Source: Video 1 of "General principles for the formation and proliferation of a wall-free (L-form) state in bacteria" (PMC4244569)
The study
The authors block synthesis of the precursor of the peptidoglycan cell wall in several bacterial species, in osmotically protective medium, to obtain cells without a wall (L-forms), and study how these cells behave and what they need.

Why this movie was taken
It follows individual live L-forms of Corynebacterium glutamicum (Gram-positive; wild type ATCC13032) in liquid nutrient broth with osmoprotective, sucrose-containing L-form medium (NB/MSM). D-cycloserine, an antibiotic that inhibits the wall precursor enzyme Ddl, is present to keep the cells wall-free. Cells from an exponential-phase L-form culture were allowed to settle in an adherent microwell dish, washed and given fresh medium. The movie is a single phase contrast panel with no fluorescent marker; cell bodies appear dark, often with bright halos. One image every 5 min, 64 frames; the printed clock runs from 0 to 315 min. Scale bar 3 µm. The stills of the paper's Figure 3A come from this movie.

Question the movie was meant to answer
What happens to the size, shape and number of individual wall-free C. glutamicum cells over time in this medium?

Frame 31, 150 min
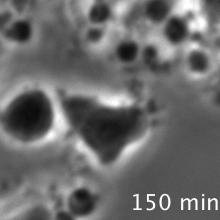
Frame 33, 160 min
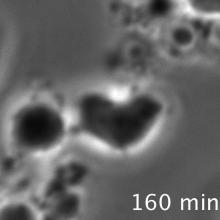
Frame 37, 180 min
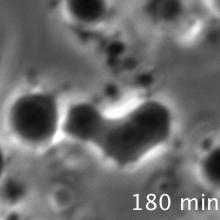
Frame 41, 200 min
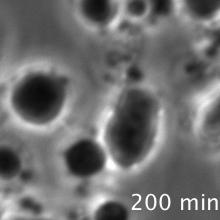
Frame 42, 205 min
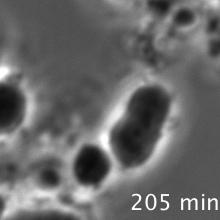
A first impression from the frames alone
The three corners of the undivided cell appear to prefigure its three daughters. Seen: from 150 to 170 min the cell has two shoulders and an opposite corner. At 180-195 min one shoulder becomes the first daughter. The rest is already bent, with one lobe from the other shoulder and one from the old corner. The hollow between these lobes at 185-195 min is on the side where the two-lobed bend reappears at 205 min, and the second waist follows there. Inference: the second division site may have been laid down before the first scission, so the cell partitions as a three-lobed body rather than by two independent shape fluctuations. Each lobe could be organised around a nucleoid, a membrane domain or an adhesion point. Caveat: the cell looks like a smooth oval at 200 min, so the memory of the site could be only apparent.

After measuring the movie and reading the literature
Three-cornered wall-less cell happens to make three daughters
One wall-less bacterium that looks heart-shaped does later split into three cells, but the outline of the second split vanishes and shifts before it settles, and the same cell was three-cornered earlier without splitting in three, so nothing shows that the corners plan the daughters.

Wall-free bacteria divide without the usual division ring: they become irregular and pieces pinch off. The first reader asked whether one Corynebacterium cell planned its three daughters as three corners. The tests that would decide this, a DNA or membrane label, sub-minute imaging and many lineages, are not available here.

The shapes are real. The cell is heart-shaped at about 115-170 min, one shoulder becomes the first daughter from 175 min, and the remainder is already two-lobed at 180-195 min. The hollow between these lobes is 6-10 px deep at 185-195 min, near 0.51 of the length.

The link to the second division is weak. The hollow is gone at 200 min. It returns at 205 min on the same side at 0.48, the reader's best point: unrelated notched outlines match this well, side included, in only about 9-15% of pairs. But this is one match noticed after the fact. At 210 min the deeper hollow is on the opposite side, and the upper lobe's share jumps from 0.60 at 220 min to 0.43 at 225 min before it settles. The remainder also swings about 60 degrees between 185 and 200 min, so rolling could hide or imitate memory.

The corner rule holds in 1 of 2 episodes of this lineage. The cell is also three-cornered at 5-25 min, sheds a small tail body near 30 min, and rounds up by 35-40 min. In the five other movies I saw no clear three-to-three case. A three-armed cell in Video 2 sheds chains, and corners in Video 5 change between frames. These are visual impressions; crowding prevented proper counts, and my automatic corner counter failed its control.

The source paper prints this very cell in Figure 3A and describes repeated deformations with divisions by 200 and 315 min. With cerulenin, L-forms become large spheres, which supports membrane surplus as driver in general; the cause was not measured in this cell. Nearest opened paper: B. subtilis L-forms bleb into several daughters at variable sites, with nucleoids biasing the site in channels (PMC7434903). Simulated growing vesicles also form several protrusions and compartments. I found no test of corner memory in a limited open-access search.

Verdict: shapes confirmed in one lineage; prefiguring of daughters by corners not supported; a brief memory of one bend is possible but unproven. Ordinary surplus-membrane division is the likeliest account, at about 75%.

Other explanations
1. Continuous bend hidden by roll (about 35% that it contributes; compatible with the best account). For: the image axis swings about 60 degrees at 185-200 min and the hollow returns at 205 min on the same side. Against: one focal plane cannot show it; it would be one bend persisting, not a plan in the corners.
2. Three-lobed partition laid down before the first scission by nucleoids or membrane domains (about 8%). For: two dark patches in the future remainder at 170-175 min; nucleoids bias division sites in B. subtilis L-forms in channels, only 4 of 45 divisions through a chromosome (PMC7434903). Against: dark patches may be thickness; lobe share wanders; the 5-25 min episode fails. Untested: no DNA or membrane label.
3. Adhesion or debris making the sharp corners (about 40% as contributor). For: adherent dish, debris beside the right shoulder, bottom corner lasting about 95-185 min. Against or untested: frame and cell jitter prevent testing a fixed anchor.
4. Optical or segmentation artefact: unlikely for the lobes (three thresholds agree in most frames; at 180 min the loosest one merges the first daughter), likely for fine corner counts.

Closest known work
Nearest opened: PMC7434903, B. subtilis L-forms; a large cell blebs into several daughters, division sites vary, unconstrained segregation is poorly regulated, blebs and tubes can retract, nucleoids bias division in channels. Different: species, DNA label, no test of corner or bend memory. PMC4244569 (source, opened): same cell, deformation then spontaneous scission. PMC5390494 (opened): surface-to-volume model of L-form division. PMC9961397 (opened): simulated growing vesicles form protrusions and several compartments. PMC10963365 (opened): protoplasts turn ovoid, dumbbell, then split unequally. PMC5123018 (abstract only): Listeria L-form vesicles and pearling. Left as new: only the untested idea that a bend keeps its place across successive scissions, from one lineage.

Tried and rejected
Automatic corner count: failed its ellipse control, not used. Upper-lobe shrinkage at 240 min as back-flow: not kept, the lobe is paler and probably out of plane. Fixed adhesion anchor: not testable because of jitter. Corner-number statistics in Videos 2 and 5: lineage links unreliable. My first argument that a mid-length waist is automatic: weakened by a check and toned down.

